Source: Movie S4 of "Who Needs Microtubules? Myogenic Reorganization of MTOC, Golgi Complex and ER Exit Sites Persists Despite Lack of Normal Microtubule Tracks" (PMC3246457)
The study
The authors use the mouse skeletal muscle cell line C2, which grows as single-nucleus myoblasts and differentiates into multinucleated myotubes. They disturb microtubules with drugs and study the organisation of centrosomal proteins, Golgi complex, ER exit sites and microtubule nucleation.

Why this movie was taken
It is the recording before treatment in a nocodazole and washout experiment (nocodazole depolymerises microtubules); Movie S5 shows the same cell after washout. The cell is a living, undifferentiated myoblast expressing EB3-GFP, which labels the plus ends of growing microtubules. No drug has been added yet. Single panel, greyscale; the display appears inverted, so darker means more EB3-GFP. Confocal microscope, 37°C; the methods give 1 frame per second before the drug. There are 31 frames, with no printed clock or scale bar. Unsure: the caption says EB3-GFP, while the legend of the related figure says EB1-GFP.

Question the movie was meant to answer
Before any drug, where is EB3-GFP signal seen in a myoblast, and how does it move and change over time?

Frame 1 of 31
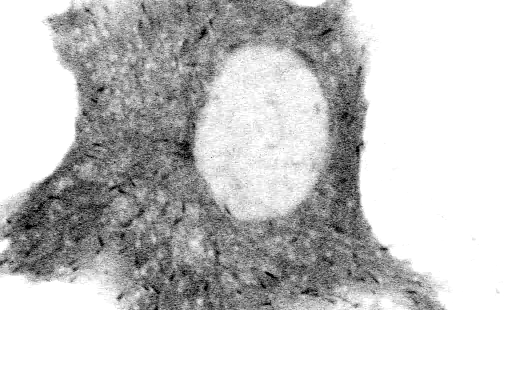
This undifferentiated C2 myoblast holds an interphase microtubule array that is probably growing at many ends at once. Tubulin adds at microtubule plus ends, and EB proteins bind the young lattice there, then let go as its nucleotide state matures. A growing end therefore carries a short EB comet, which is lost when growth stops. In proliferating myoblasts, as in many cultured cells, the centrosome is the main nucleation site, whereas in myotubes nucleation is known to shift to the nuclear envelope and other sites. The nocodazole and washout to come will test where microtubules restart; this movie gives the same cell's baseline.

EB3-GFP marks short, separate streaks across the cytoplasm, including the spread processes and cell margins, so plus ends lie far from the cell centre. A denser patch abuts one side of the nucleus, with a few streaks nearby; it is probably the centrosome, though one frame cannot show comets leaving it. Much of the EB3-GFP is a diffuse cytoplasmic haze, presumably unbound protein plus some lattice binding. The nucleus largely excludes it, as expected for a dimer too large to diffuse freely through nuclear pores, and the small pale spots are probably organelles. Growth direction and speed need later frames.

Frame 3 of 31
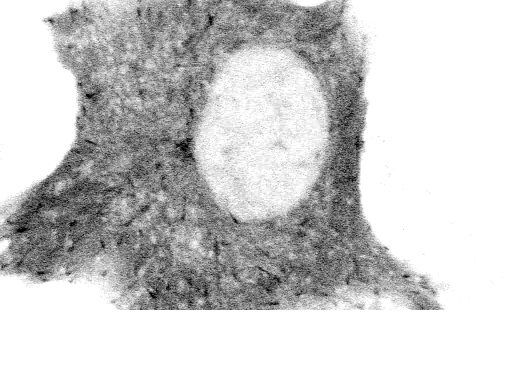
Individual microtubules are now visibly growing, because the EB3-GFP streaks advance along their own long axes instead of jittering in place, as expected if tubulin is adding at the tip while EB3 leaves the older lattice behind. Over about two seconds, two comets near the concave cell margin move toward that edge, another above the nucleus heads away from it, and one follows the lower nuclear border, so a growing microtubule can run along the nucleus as well as outward. If the nucleus is about 15 µm long, the faster comets cover roughly 0.5 µm per second, within the range known for interphase cells.

The juxtanuclear patch stays put while these tips move, which supports a fixed centrosomal site over a passing cluster of ends. A short streak now lies just above it along the nuclear edge and may be a new microtubule leaving, but its origin is not resolved. Some other streaks fade, through either loss of growth or exit from the confocal plane.

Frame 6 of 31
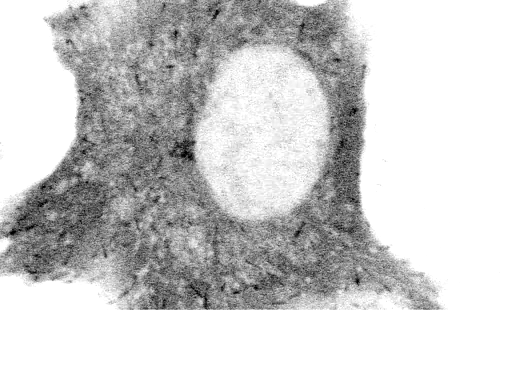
The microtubules reaching the cell edge seem to be ending their growth there, while others keep extending in the interior. The comet at the concave margin goes on to the edge over the first two seconds, then its EB3-GFP is almost gone. In the lower left process, another comet moves to the tip and then holds position. Plus ends that meet the cortex often pause or switch to shrinkage, which sheds EB3; leaving the confocal plane could also explain the loss. Another short comet creeps outward toward the lower margin of that process, and one above the nucleus advances slowly, both roughly 0.2–0.3 µm per second by the same assumed nuclear scale, so tips grow at unequal speeds.

New comets appear as others vanish, including along the far margin, suggesting steady turnover. The juxtanuclear patch persists, but the streak above it fades without clearly moving away, so it no longer supports a microtubule leaving; no departure from the patch is yet resolved.

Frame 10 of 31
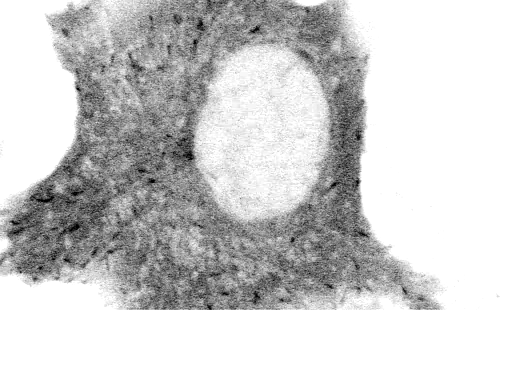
More microtubules are now growing within the lower left process, where several EB3-GFP comets appear over about four seconds, mostly aligned with its long axis. Existing bundles probably guide new tips this way. Some barely advance: one near the upper margin stays almost in place for about three seconds, consistent with slow growth or successive tips using one track. Elsewhere, a comet in the cytoplasm beyond the concave margin extends steadily away from the cell centre, roughly 0.3–0.4 µm per second by the assumed nuclear scale. Comets also lie along the opposite margin, so some microtubules probably grow parallel to the cortex there.

The juxtanuclear patch changes while staying in place: it resolves into short streaks, then shrinks to a small spot at the nuclear edge. Separate comets now lie between it and the process, perhaps outgoing microtubules, but their paths cannot be traced back to it. A slight focal shift could both dim the patch and reveal comets in the process.

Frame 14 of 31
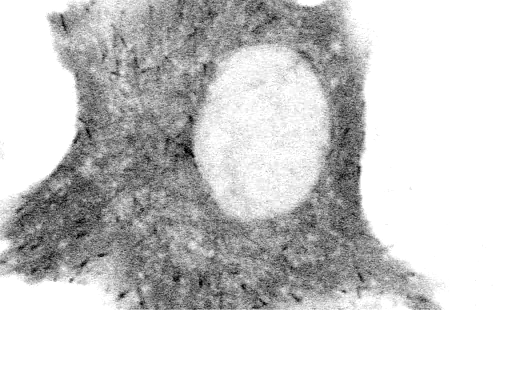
Microtubules continue to grow outward, and the case for a centrosomal origin becomes much stronger because plus ends can now be followed away from the juxtanuclear patch. One EB3-GFP comet emerges from its lower side and moves down the nuclear edge to about 1.3 µm from the patch centre, at roughly 0.2 µm per second by the assumed nuclear scale. Another moves up the nuclear edge from its upper side at a similar pace. The patch also recovers and repeatedly resolves into short streaks, as expected if a fixed nucleation site keeps bearing young ends. A separate comet between the patch and the lower left process advances away from the nucleus for about three seconds, at roughly 0.3 µm per second, then fades; its origin is not seen.

In the process, two comets creep outward one behind the other along its lower margin, probably guided by a shared bundle or the cortex, and another runs along the upper margin toward the tip. A spot also creeps along the concave margin itself, a first hint that a tip can follow the cortex. By the end, comets have thinned in the process while others appear below the nucleus, so this looks like local turnover.

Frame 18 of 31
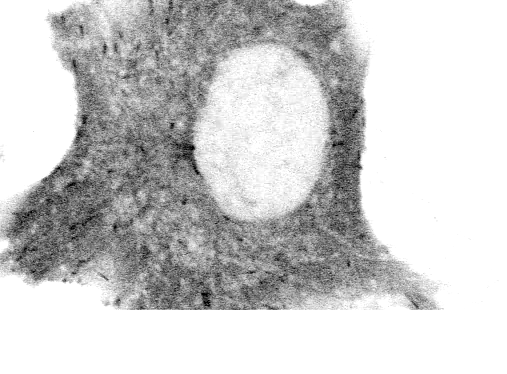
Microtubules keep leaving the juxtanuclear site along the nuclear edge, one behind another. The EB3-GFP comet already on this route reaches about 2 µm from the patch centre, and a second streak lengthens out of the patch behind it until the two nearly merge against the nucleus. Other streaks at the patch end as short, nearly parallel lines pointing away from the nucleus. Successive tips from one place fit repeated nucleation, probably at the centrosome, with the envelope or an existing microtubule guiding them.

Below the nucleus, a comet advances outward at roughly 0.5–0.6 µm per second by the assumed nuclear scale. Others there also move outward, then thin out, through exit from view or stopped growth. At the upper base of the lower left process, one comet instead begins to grow toward the cell interior. Along the process's lower margin, the trailing comet still creeps toward the tip.

At the concave margin, EB3-GFP now lies along the edge, where one comet creeping along it and another arriving from the interior seem to merge. Some tips may therefore follow the cortex; in control C2C12 myoblasts most stop soon after reaching it, and about a fifth grow on (PMC1971230).

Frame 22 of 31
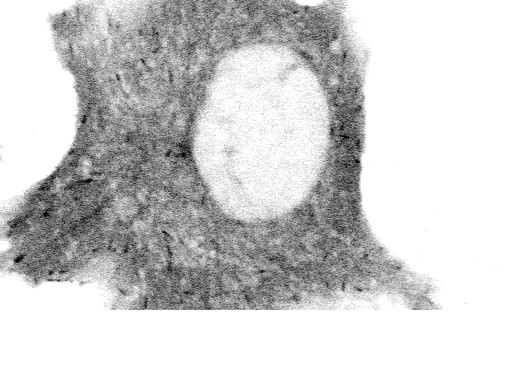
A microtubule continues to grow out of the juxtanuclear site along the nucleus, now clear of the patch. The front of its EB3-GFP streak moves along the nuclear edge from about 2 to more than 3 µm from the patch centre over four seconds, at roughly 0.3 µm per second by the assumed nuclear scale, dimming but still traceable. The patch behind it stays in place and keeps its short streaks, which supports repeated nucleation there, probably at the centrosome, although the initiation itself is not seen. A separate spot on the patch's outer side barely moves and adds little.

Growth is not purely outward. At the upper base of the lower left process, a streak's inner end advances steadily toward the cell interior for the whole interval, at roughly 0.3 µm per second. This is best explained by an inward-growing plus end on a non-centrosomal, bent or looped microtubule. Nearby, another comet heads toward the lower margin, slowing and then fading. An indentation of the nuclear edge becomes clearer, so a slight focal change may explain some losses.

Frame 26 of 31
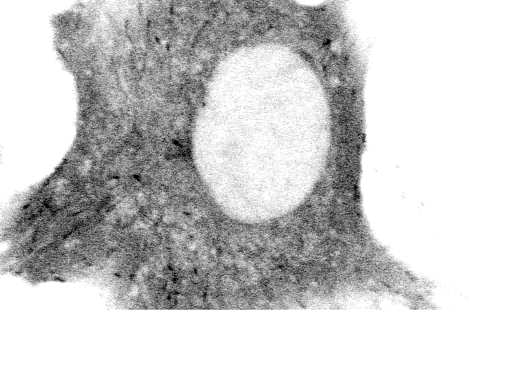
Microtubules still grow in several directions, and the narrow strip on the far side of the nucleus gives a clear example of a plus end reaching the cortex. One EB3-GFP comet crosses this strip at roughly 0.4–0.5 µm per second by the assumed nuclear scale and arrives at the margin; in the last frame signal lies along the edge, as if the tip is being deflected.

The comet leaving the juxtanuclear site can still be traced along the nuclear edge to about 4 µm from the patch. The inward-growing end at the upper base of the lower left process also keeps advancing, so both directions of growth are sustained. In the process, one comet advances outward for two seconds and then disappears, while the one at the tip also vanishes, and signal appears along a longer oblique line, probably a microtubule bundle. The patch again fans into streaks, consistent with repeated nucleation.

Between the last two frames nearly every comet changes at once, the pale organelles shift more than before, and the haze brightens by about 5%. More time than the nominal second, probably about four seconds, seems to have passed, so comets cannot be matched confidently across that step.

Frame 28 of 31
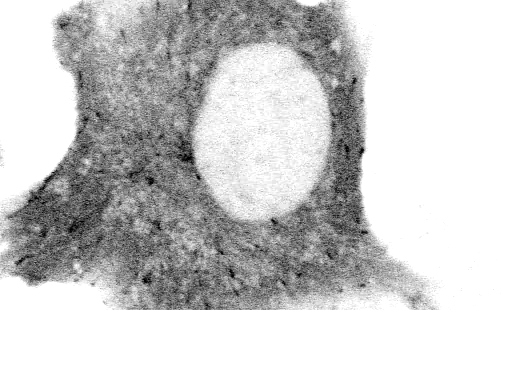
A microtubule again leaves the juxtanuclear site along the nuclear edge. An EB3-GFP streak projects from the lower side of the patch, and in the next frame a separate comet lies about 1.2 µm further along the same edge. Comets and organelles now change about four times more per frame than earlier, so these frames are probably about four seconds apart. The step is then roughly 0.3 µm per second by the assumed nuclear scale, in line with earlier tips on this route, which supports one tip departing from a centrosomal site.

Below the nucleus, several comets point away from it and one lies at the lower nuclear edge. None can be traced back at this sampling, so they may be tips arriving or resuming growth, and their number only fluctuates.

In the lower left process, the oblique line breaks into separate streaks, suggesting several tips sharing a track, while a comet near the process tip advances only slowly. At the concave margin, short streaks give way to EB3-GFP lying along the edge, again consistent with tips bending to follow the cortex.

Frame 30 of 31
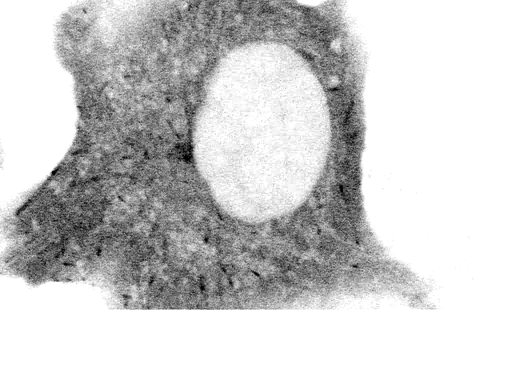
The microtubule that left the juxtanuclear site keeps growing along the nucleus. Its EB3-GFP comet lies about 4 µm from the patch centre in one frame and almost 6 µm in the next. At the roughly four seconds per frame suggested by the overall pace of change, it grows at about 0.4 µm per second by the assumed nuclear scale, so a single tip explains the series. The patch meanwhile darkens in place, as expected if a centrosome keeps bearing young plus ends. A streak also appears above the patch and its outer end lies further away in the next frame, but a gap separates it from the patch at first, so its origin is less certain.

Signal along the concave margin thins into a line whose bright part shifts toward the process tip, with another spot behind it. This strengthens the idea that tips bend to follow the cortex and keep growing.

The upper left corner of the cell draws back by about 0.4 µm over this interval while the concave and far margins stay still, a local withdrawal. Elsewhere comet turnover continues without a cell-wide change.

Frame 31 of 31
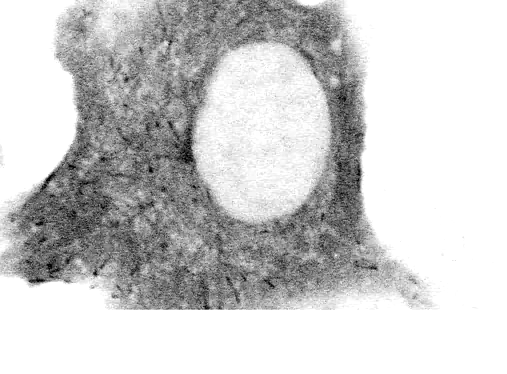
The microtubules keep growing outward to the end of this untreated baseline. Below the nucleus, several EB3-GFP comets lie further along their own axes toward the lower edge. In the lower left process, one nears the lower margin and another now lies along it. At the concave margin, the leading line is gone, but the spot behind it has advanced and lengthened toward the process tip, as if a second microtubule is following the cortex.

Matched as single tips, many of these steps are about 1.2–2 µm by the assumed nuclear scale. Because the pale organelles also change about four times more per frame than at the start, the interval is probably about four seconds, giving 0.3–0.5 µm per second. Growth has therefore not visibly sped up.

The streak above the juxtanuclear patch darkens but its outer end does not advance, so it may mark successive tips on a shared track. The upper left corner withdraws a little further. The persistent patch, with tips leaving it along the nucleus, points to centrosomal nucleation and is a reference for where growth restarts after nocodazole washout.

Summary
This undifferentiated myoblast keeps a dynamic interphase microtubule array. EB3-GFP binds the young lattice at growing plus ends, forming comets that disappear when growth stops or the tip leaves the confocal plane. Frames 1–25 fit the nominal 1 frame per second. From frame 25 on, comets and organelles change about four times more per step, so the last six intervals are probably about 4 s each (reason not given) and the movie spans nearer 45–50 s than 30 s. Comets continually appeared, advanced and vanished, without an obvious cell-wide change. From 0–5 s, tips grew toward the margins, and some lost EB3-GFP or stalled there. Around 5–13 s, many ran along the lower left process, probably guided by bundles. From about 15 to 24 s, one tip grew steadily inward. From about 10 s, and more clearly in frames 28–31, signal lay along the concave margin, as if tips bent to follow the cortex. A juxtanuclear patch, probably the centrosome, stayed in place, and successive comets left it along the nuclear edge. Of 39 comets tracked in the first 24 s, 28 grew outward, 7 sideways and 4 inward; the median speed was about 0.3 µm per second (mostly 0.2–0.4), assuming a nucleus 15 µm long.

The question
Before any drug, EB3-GFP lies in short comets throughout the cytoplasm, along the margins and in processes, in a persistent patch against one side of the nucleus, and as a diffuse haze largely excluded from the nucleus. Comets advance along their long axes, mostly outward, while the patch changes shape in place. The movie answers location and general motion clearly (frames 1–25). It also shows growth from the patch: comets move from it along the nuclear edge for about 4 µm (frames 10–25) and, at coarser sampling, almost 6 µm (frames 27–30). None is followed to the periphery and many start elsewhere, so the patch is one source, not shown to be the only one. The same cell after washout (Movie S5) regrows an aster from a focus beside the nucleus, which supports calling it the centrosome, though no centrosome marker is present.

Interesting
1. EB3-GFP signal follows the concave margin (frames 11–20 and 28–31). Tips may be deflected by the cortex and keep growing, perhaps along actin cables. In control C2C12 myoblasts only about a fifth of plus ends grow on after reaching the cortex, rising to about 90% without EB3 (PMC1971230), so cortical growth here may depend on EB level or edge shape. Confidence is moderate. Faster two-colour imaging with actin, on straight versus curved micropatterned edges, would test it.

2. Successive comets from the patch use the same route down the nuclear edge (frames 10–25 and 27–30). The envelope, or a microtubule already lying on it, may guide tips before differentiation. Confidence is high for repeated departure and low for the guide. Tracking in 3D with microtubule lattice and centrosome markers, then disrupting the links between nucleus and cytoskeleton, would test it.

3. The upper left corner of the cell draws back about 1 µm, almost all of it in frames 27–31, while the concave and far margins hold still. A comet had run into this corner earlier (frames 9–17), and few are distinct there at the end. It may be retracting as microtubule growth locally declines, in either causal order. Confidence is moderate for withdrawal, because local focus could shift a thin edge, and low for the link. Longer recordings with a membrane marker and local microtubule or myosin inhibition would test it.

